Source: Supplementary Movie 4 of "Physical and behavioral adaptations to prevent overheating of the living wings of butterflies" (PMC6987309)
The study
The authors examine living tissues in the wings of adult butterflies by light microscopy, and separately study wing temperature and behaviour.

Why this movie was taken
It is part of the basic description of living tissue in the scent pad, a male androconial (pheromone) organ where the two wing membranes are not fused, leaving a pocket. The animal is a living white-M hairstreak, Parrhasius m-album, anaesthetised with CO2, with scales brushed off both wing sides and the body held with wax between two microscope slides. No stain is mentioned for this movie. It is a processed video in which hemocytes, semitransparent cells carried in the hemolymph, are highlighted; the processing method and the meaning of individual colours are not stated. A title card has a wing diagram with the scent pad in yellow-orange. In a later layout, a small overview at lower left outlines the scent pad (yellow dashes); its red box appears to mark the enlarged area at right, where a circle is left bright. On-screen text includes the authors' interpretation. Frame interval, playback speed and scale are not given.

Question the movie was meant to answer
Do hemocytes or any structures in or beside the scent pad move, and if so where, in what direction and with what timing?

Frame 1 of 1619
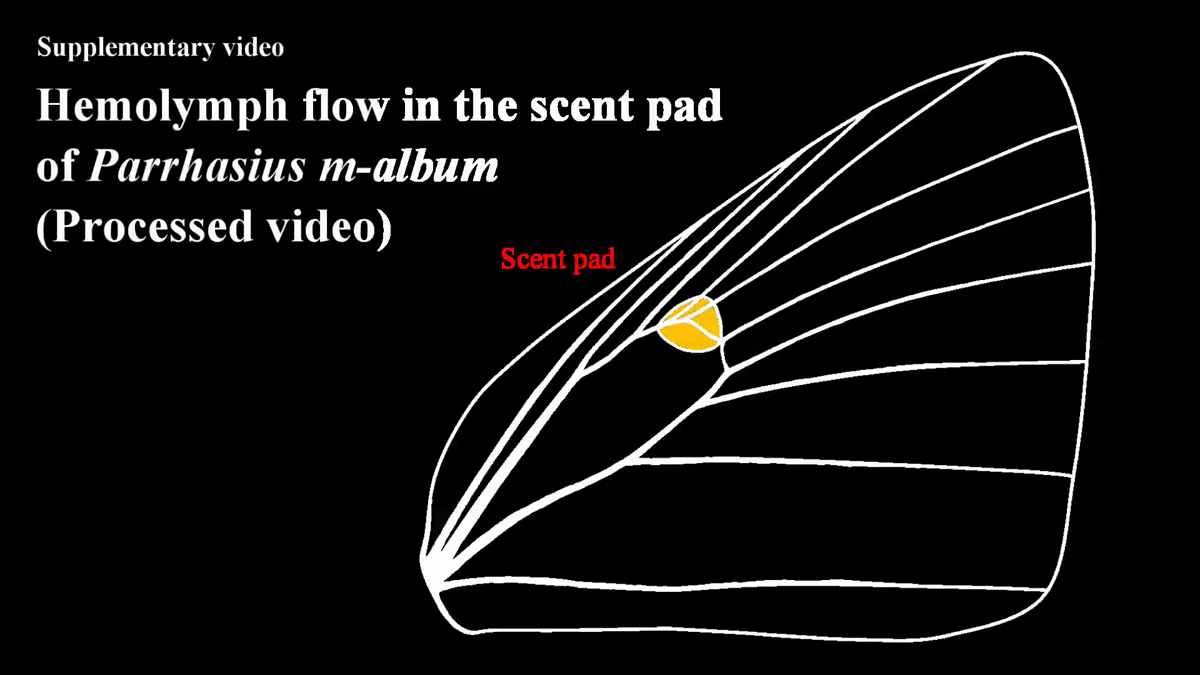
The scent pad is a living pocket in the male hairstreak's wing, where pheromone-associated scales and their cells need a supply from the body. Over most of an adult wing the two cuticle membranes are pressed together, leaving hemolymph and tracheae largely confined to the veins. In the pad the membranes stay unfused, so hemolymph could spread between them and probably brings water, fuel and pheromone precursors to the secretory cells.

The diagram places the pad at the far front corner of the discal cell, with veins that run out from the wing base crossing or bordering it, so the pocket may exchange fluid with them. In other Lepidoptera, the heart and the thoracic pulsatile organs, together with tracheal volume changes, drive wing hemolymph, often tidally with periodic reversals. Whether this pad is fed that way, or has a pump of its own, is what the movie can test: drifting hemocytes act as natural tracers of direction and timing, and any beating wall or tube would point to a local drive. CO2 anaesthesia may alter heart rhythm, so rates may not match those of an alert butterfly.

No tissue is visible yet. The title's "hemolymph flow" is the authors' reading, and the pad's resting state remains unknown.

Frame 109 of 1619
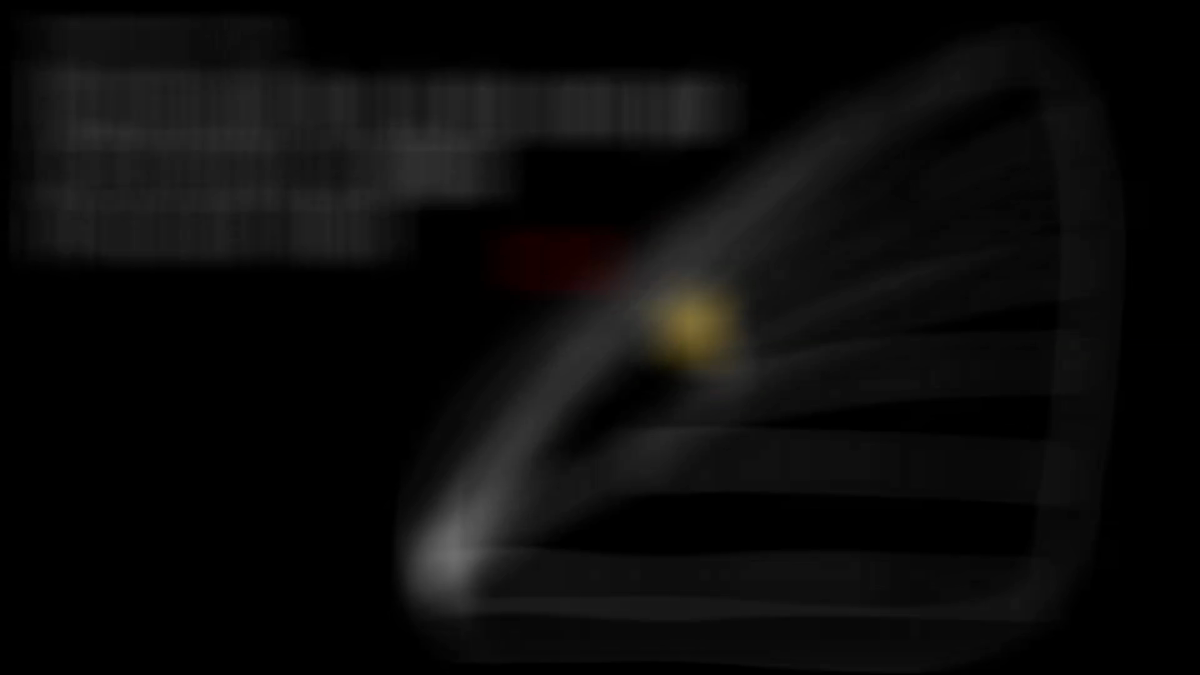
The scent pad has still not been shown alive, so nothing can yet be said about its hemolymph or hemocytes. Through this interval the wing diagram stays fixed and then blurs out as an edited transition, so the softening of the veins and pad is not tissue movement.

The drawing does sharpen one expectation: veins branch within the pad itself, so hemocytes could reach the pocket through openings in those veins rather than only across its margin. That is a guess from a schematic, and living tissue must show whether cells leave a vein, pass through it, or circulate in the pocket. Steady drift one way would suggest a through-flow circuit, whereas back-and-forth drift would suggest tidal pressure changes; either could be driven from the thorax or locally.

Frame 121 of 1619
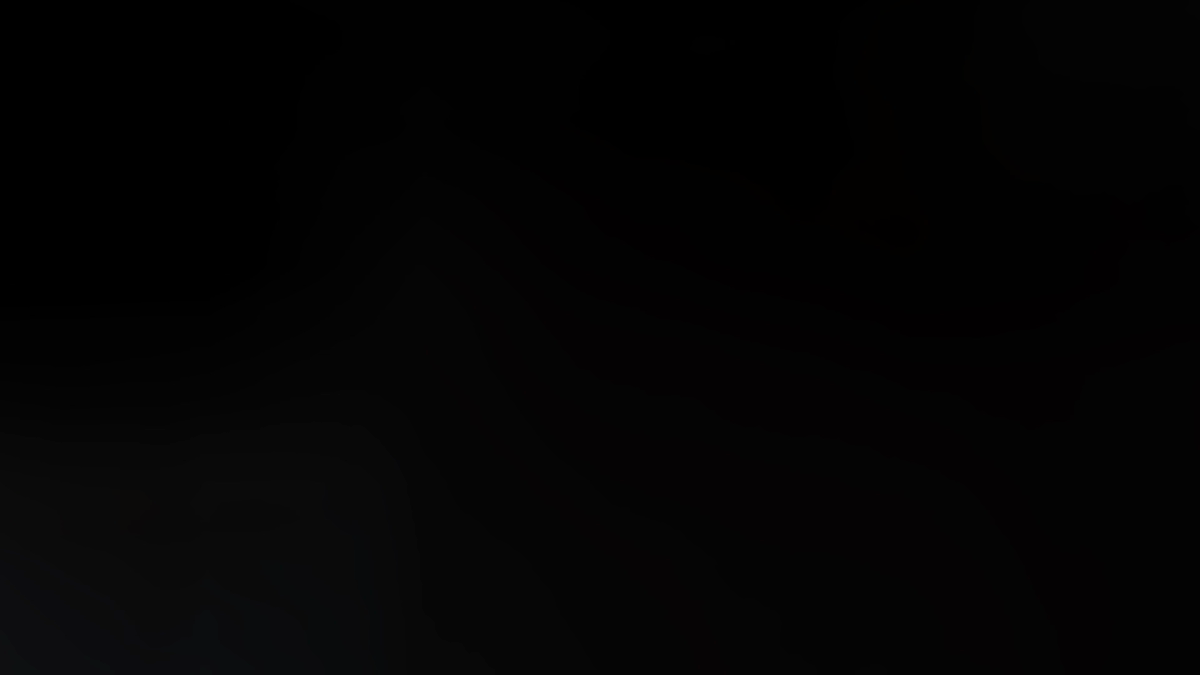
The scent pad's hemolymph and hemocytes remain unobserved: the wing diagram has faded to black, and only the first faint, heavily blurred trace of the next scene is arriving. If this is the living wing, its tissue is not yet resolvable, and the smooth bands that appear on brightening are too degraded by the transition to be read as veins, tracheae or moving fluid.

This interval therefore neither supports nor weakens through-flow, tidal exchange or a local pump. Once the tissue is clear, the useful first comparison will be between drifting hemocytes and fixed landmarks such as scale sockets or tracheae, because cells moving past stationary landmarks would separate hemolymph flow from whole-wing movement.

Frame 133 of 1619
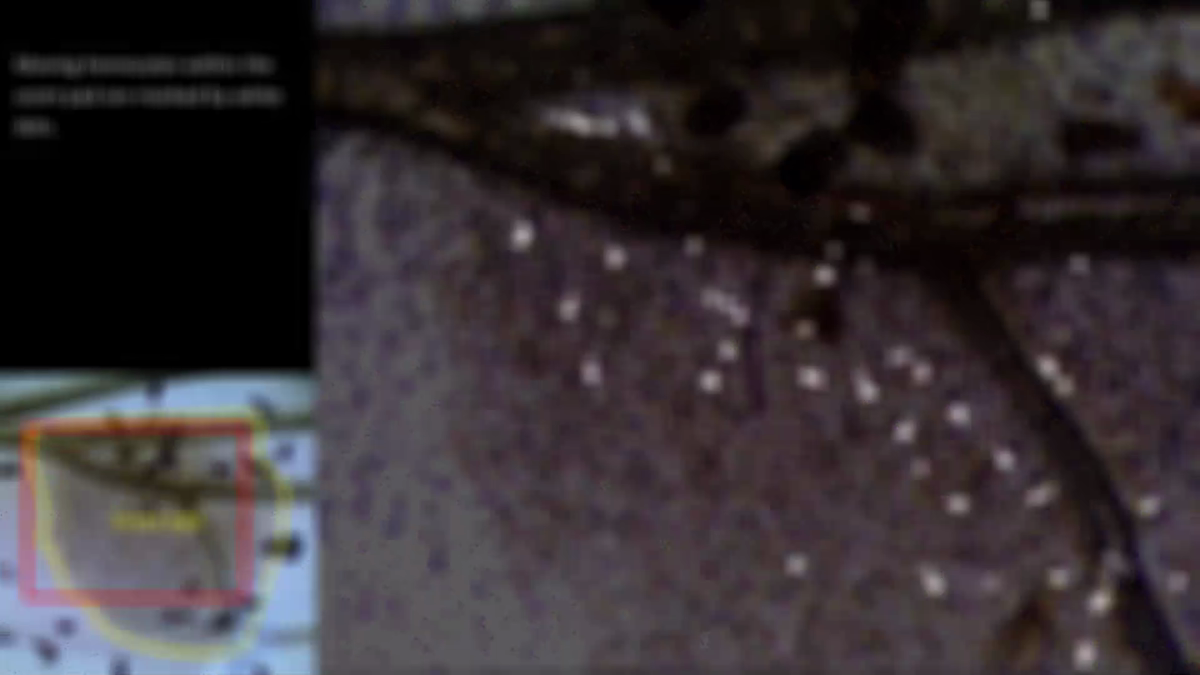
The scent pad's hemolymph space now comes into view in the living wing, and it appears to hold many hemocytes outside the veins. A few dozen highlighted spots scatter across the membrane between a thick vein and the branch that leaves it, with some beyond the branch. In fused wing membrane such cells would have no room, so this spread fits an open pocket where hemolymph can bathe the pad cells directly, and the branch within the pad matches the earlier diagram.

The still-blurred caption seems to say the marks are moving hemocytes. If so, they map flow rather than all cells, and stationary hemocytes could be missing. The marks crowd near the veins and thin out toward the pale proximal side, perhaps because flow is concentrated there, but uneven detection could do the same. The scene is only fading in, so drift direction, rhythm and entry from the veins remain untested.

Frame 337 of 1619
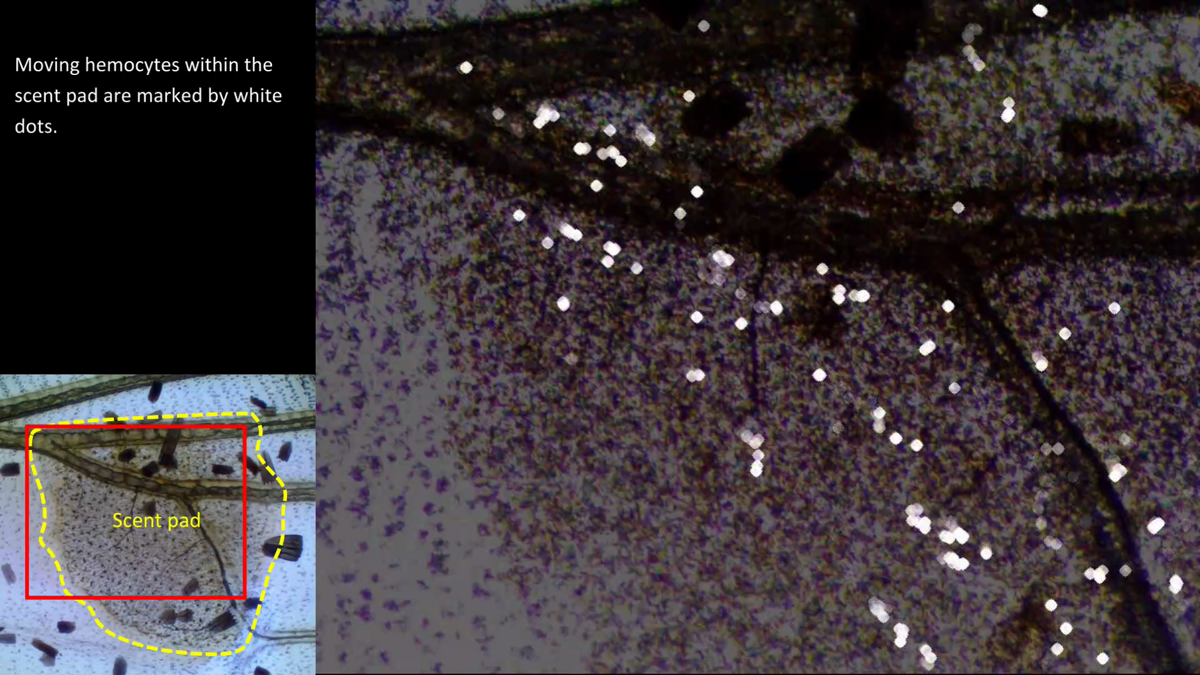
The scent pad's hemolymph appears to be flowing through the pocket, carrying hemocytes between its membranes. Spots change position and form short chains while the veins and the dark patch stay fixed, so the cells move relative to the tissue, not with the wing. If the faint end of each chain is the older position, most clear tracks below the thick vein lead away from it, obliquely toward the rear of the pad and roughly alongside the branch. Successive cells take similar but not identical paths, as expected of fluid threading an open, pillared space rather than a tube.

Hemocytes also appear in the wedge between the main veins, so more than one compartment is perfused. The pale side stays nearly empty; because it lies near the pad's outlined edge, the membranes there may be fused. No reversal is evident, though sparse sampling could miss brief ones. One spot by the front vein never shifts, so not every mark need be a travelling cell. No pump is identifiable, and exit from the veins remains unproven.

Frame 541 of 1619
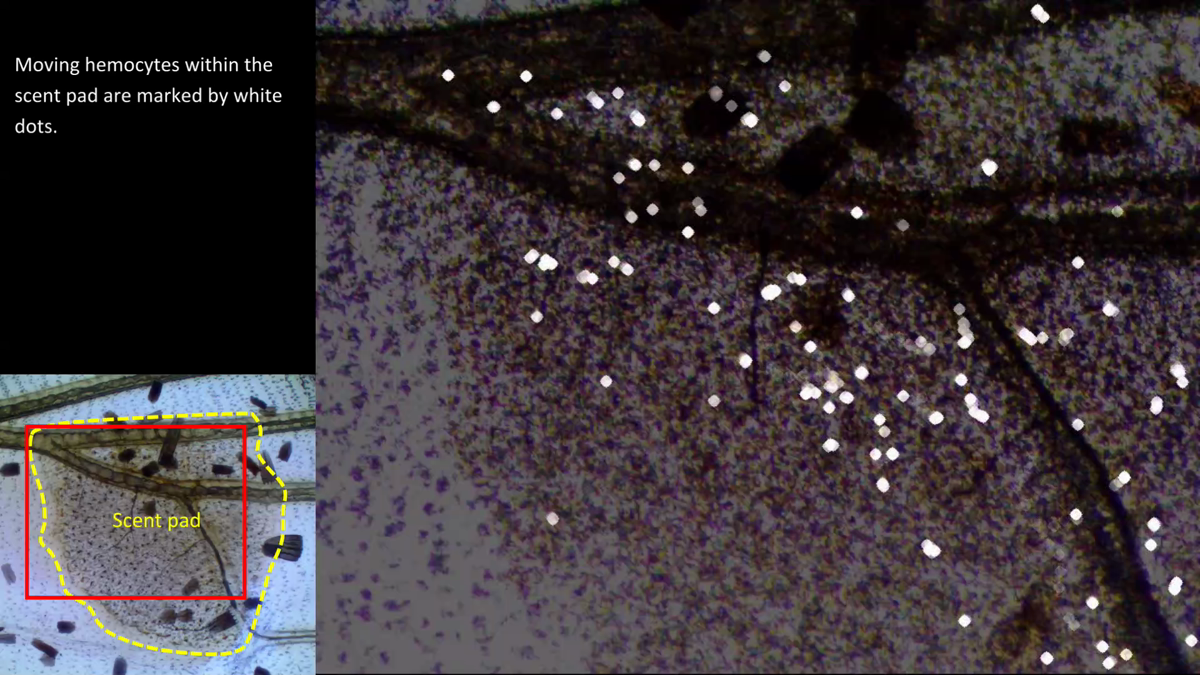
Hemolymph keeps crossing the scent pad in one prevailing direction, with hemocytes carried from beside the thick vein toward the rear, roughly parallel to the branch. Where chains show a clear faint-to-bright order, the bright end usually lies rearward, and no clear reversal appears. The cells reuse a corridor beside the branch, while others take scattered routes, fitting fluid that threads an unfused pocket along its easiest paths.

The flow is probably uneven: long, widely spaced chains beside the branch alternate with short, compact ones, and the rear corridor fills, then thins, while cells gather again nearer the thick vein. Pulses in a one-way stream could do this, but so could uneven hemocyte arrival or detection, since slow cells may go unmarked.

The distal part of the thick vein also conducts, and outward: several hemocytes run along its lumen toward the wing tip, bright end leading. Another (about frames 454–484) can be followed out of that lumen, rearward across the vein's dark edge at the root of the branch, and onto the branch's distal side. The vein therefore probably feeds the pad there, through an opening or a layer above or below it that focus cannot separate. No beating structure is evident.

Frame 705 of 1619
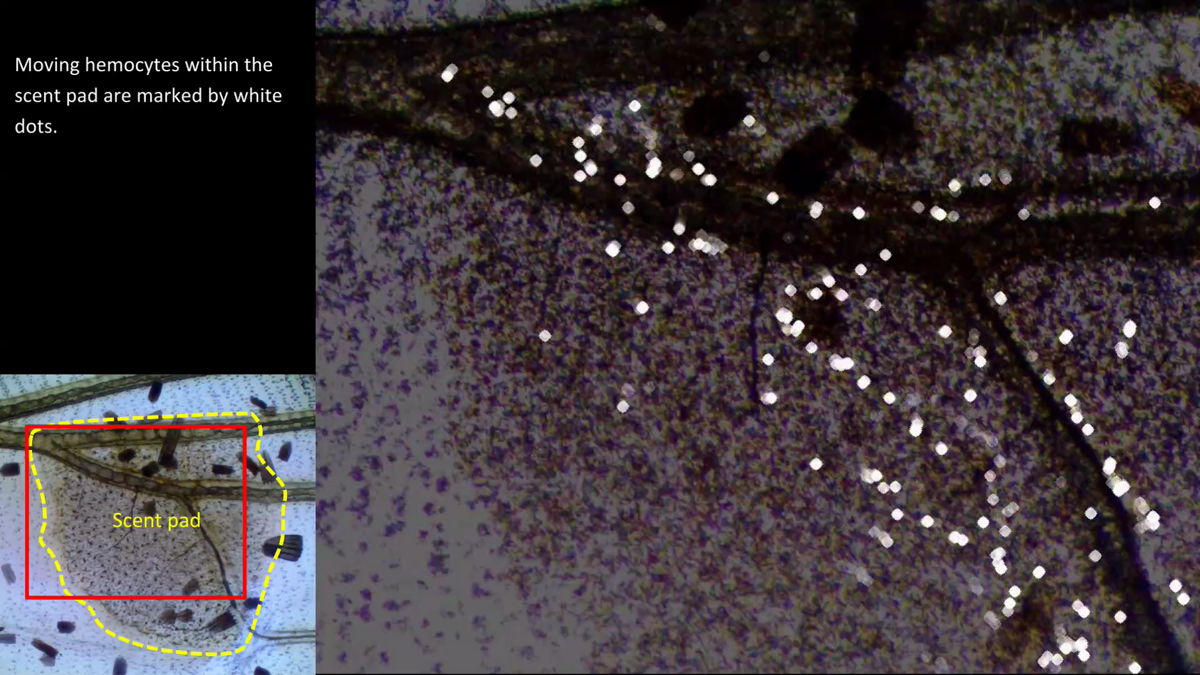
Hemolymph still perfuses the scent pad in the same direction, and the wedge and the pocket now look more like one connected route. Strings of hemocytes repeatedly lie across the thick vein's proximal part and appear on its pocket side, where clear faint-to-bright chains point rearward and distally. Cells probably pass over, under or through openings in this vein, though focus cannot say which, and no single cell is followed all the way.

Inside the pocket, hemocytes repeatedly skirt the dark patch and run beside the short thin strand, perhaps a trachea, so internal structures may steer the stream; poor detection over the patch could also contribute. Downstream, cells converge toward the branch's rear part, and several now line the branch itself, a possible exit, though entry is not shown.

Chain spacing still varies, but no clear reversal or beating structure appears, so through-flow remains favoured over tidal exchange, its pump unidentified. The mark by the front vein, earlier called fixed, has disappeared, so it may have been a lingering cell.

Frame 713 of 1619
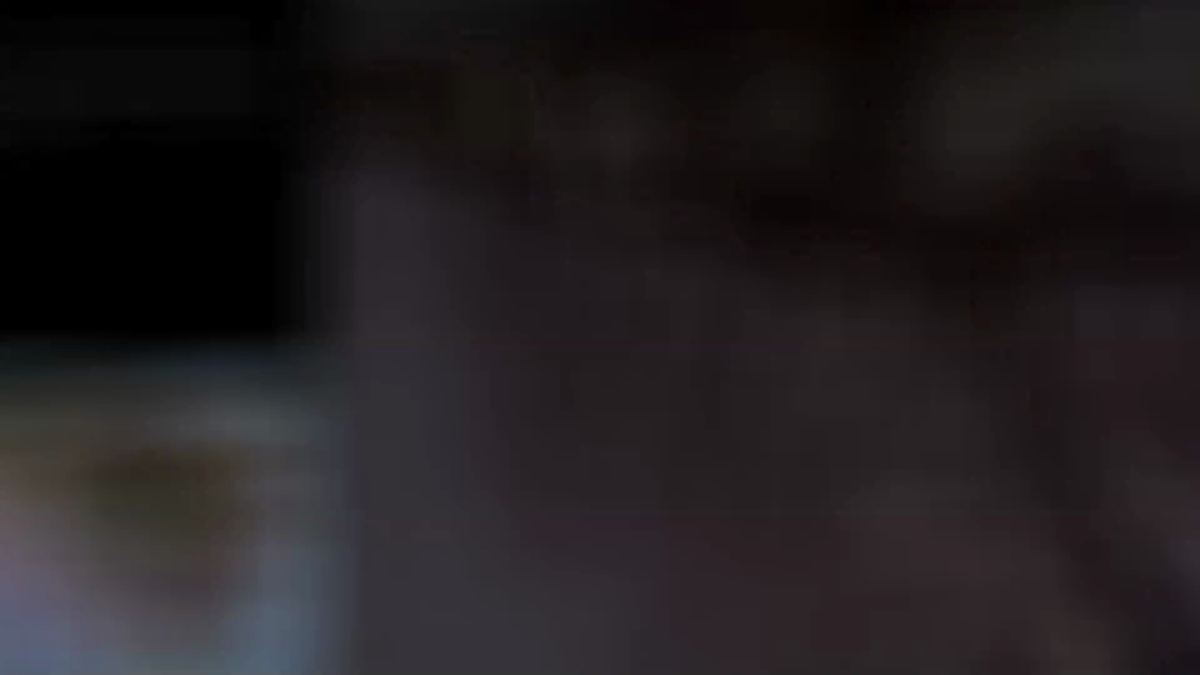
The scent pad's flow is hidden by an edited fade to black, so the vanishing hemocytes do not mean that perfusion stopped. In the last clear view, cells were still spread from the wedge across the thick vein, through the pocket and alongside the branch. Through-flow therefore remains the best reading so far, with its pump and exit unidentified.

One earlier idea weakens: the dark patch that hemocytes seemed to skirt matches, in the overview, a small brown body resembling the loose scales left on the wing. It is probably a scale on the outer surface that hides cells passing beneath it, rather than an internal structure steering the stream.

The branch also looks like a narrow, solidly dark line, without the paired walls and pale interior of the main veins. It could be a slender vein or an air-filled trachea, so cells lining it may be travelling beside it rather than leaving through it.

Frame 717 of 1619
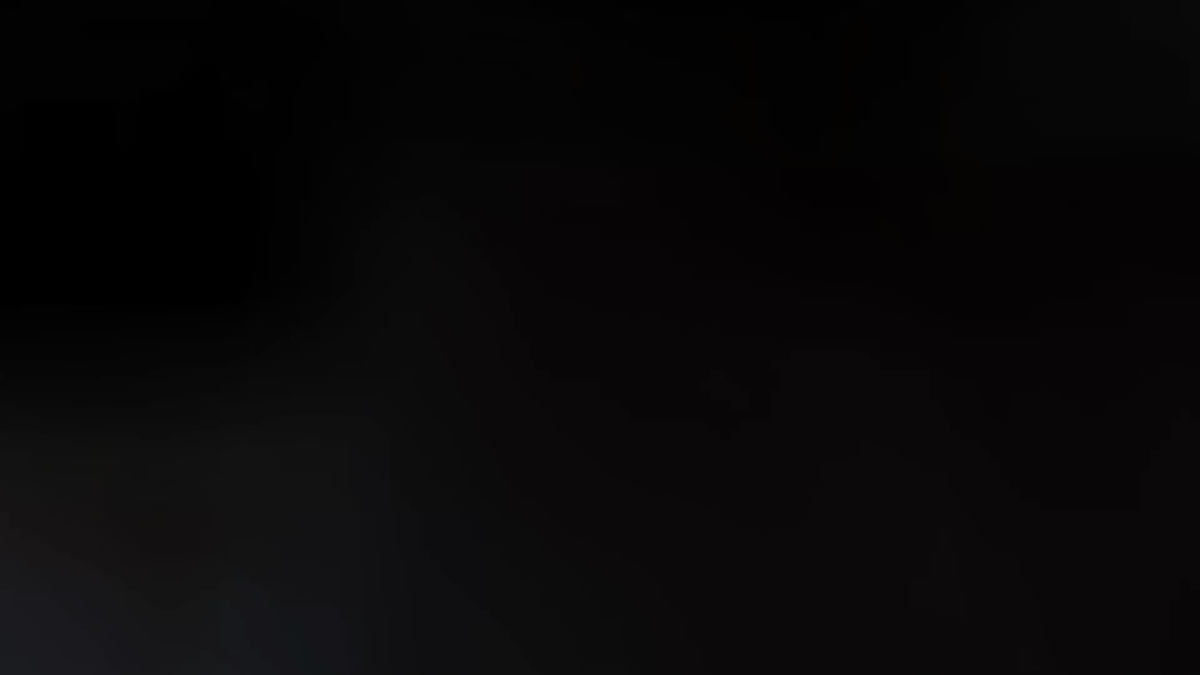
The scent pad gives no new evidence here, because the edited fade to black is now almost complete and neither hemocytes nor veins can be resolved. The tissue dims everywhere together over a few frames, the small overview included, so this is not a slowing or emptying of the hemolymph.

The account therefore stays where the first sequence left it: hemocytes were moving one way from the thick vein toward the rear of the pad, with the driving pump and the exit unknown. That stretch alone cannot exclude slow tidal flow, since a reversal with a period longer than the clip would look like steady through-flow. If living tissue returns, a change in hemocyte direction, or a structure that contracts rhythmically in or beside the pad, would be the most informative thing to find.

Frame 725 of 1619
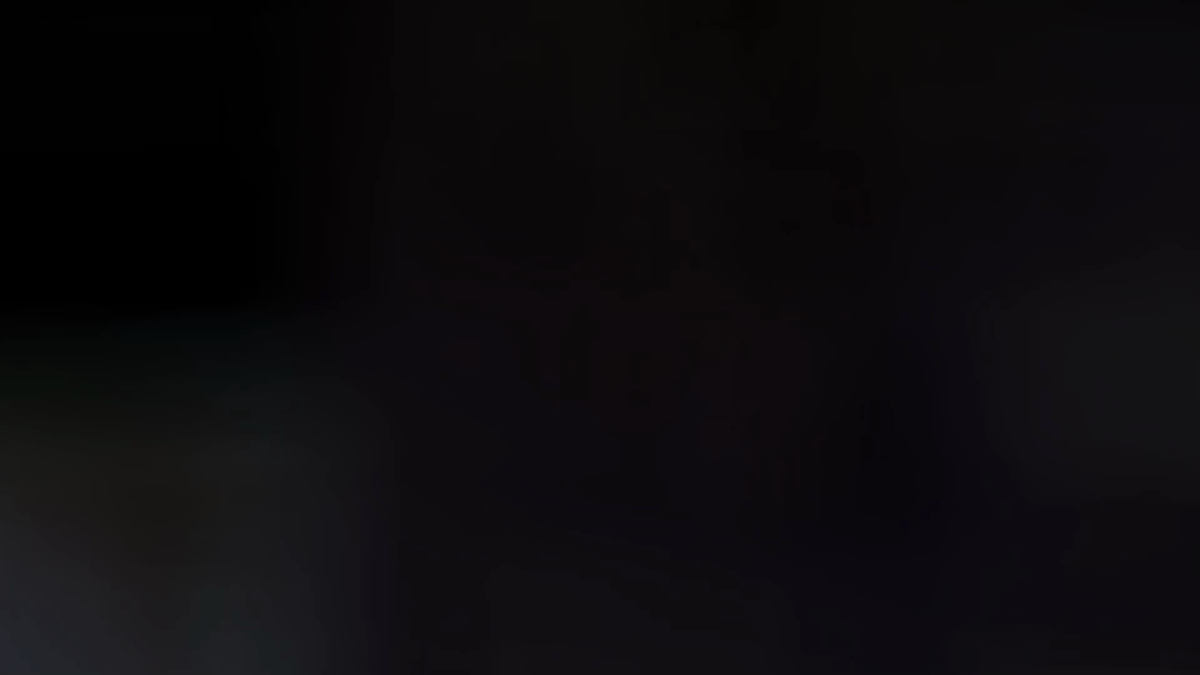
The scent pad reveals nothing new about its flow yet: the first sequence has gone fully to black and a different view is only beginning to appear, too dim and blurred for hemocytes, veins or any wall movement to be resolved. The change is an edit, so it cannot be joined to the earlier sequence as one continuous record of perfusion.

The new scene keeps a small overview but enlarges a different-looking part of the wing, with one pale patch that may be the start of the circle left bright over a chosen structure. If so, the focus probably shifts from drifting hemocytes to something local, in or beside the pad. A structure that contracts there in place while the surrounding veins stay still would support a local pump. More hemocytes passing through would instead only extend the flow map. One-way flow therefore remains the best reading, and its drive remains unknown.

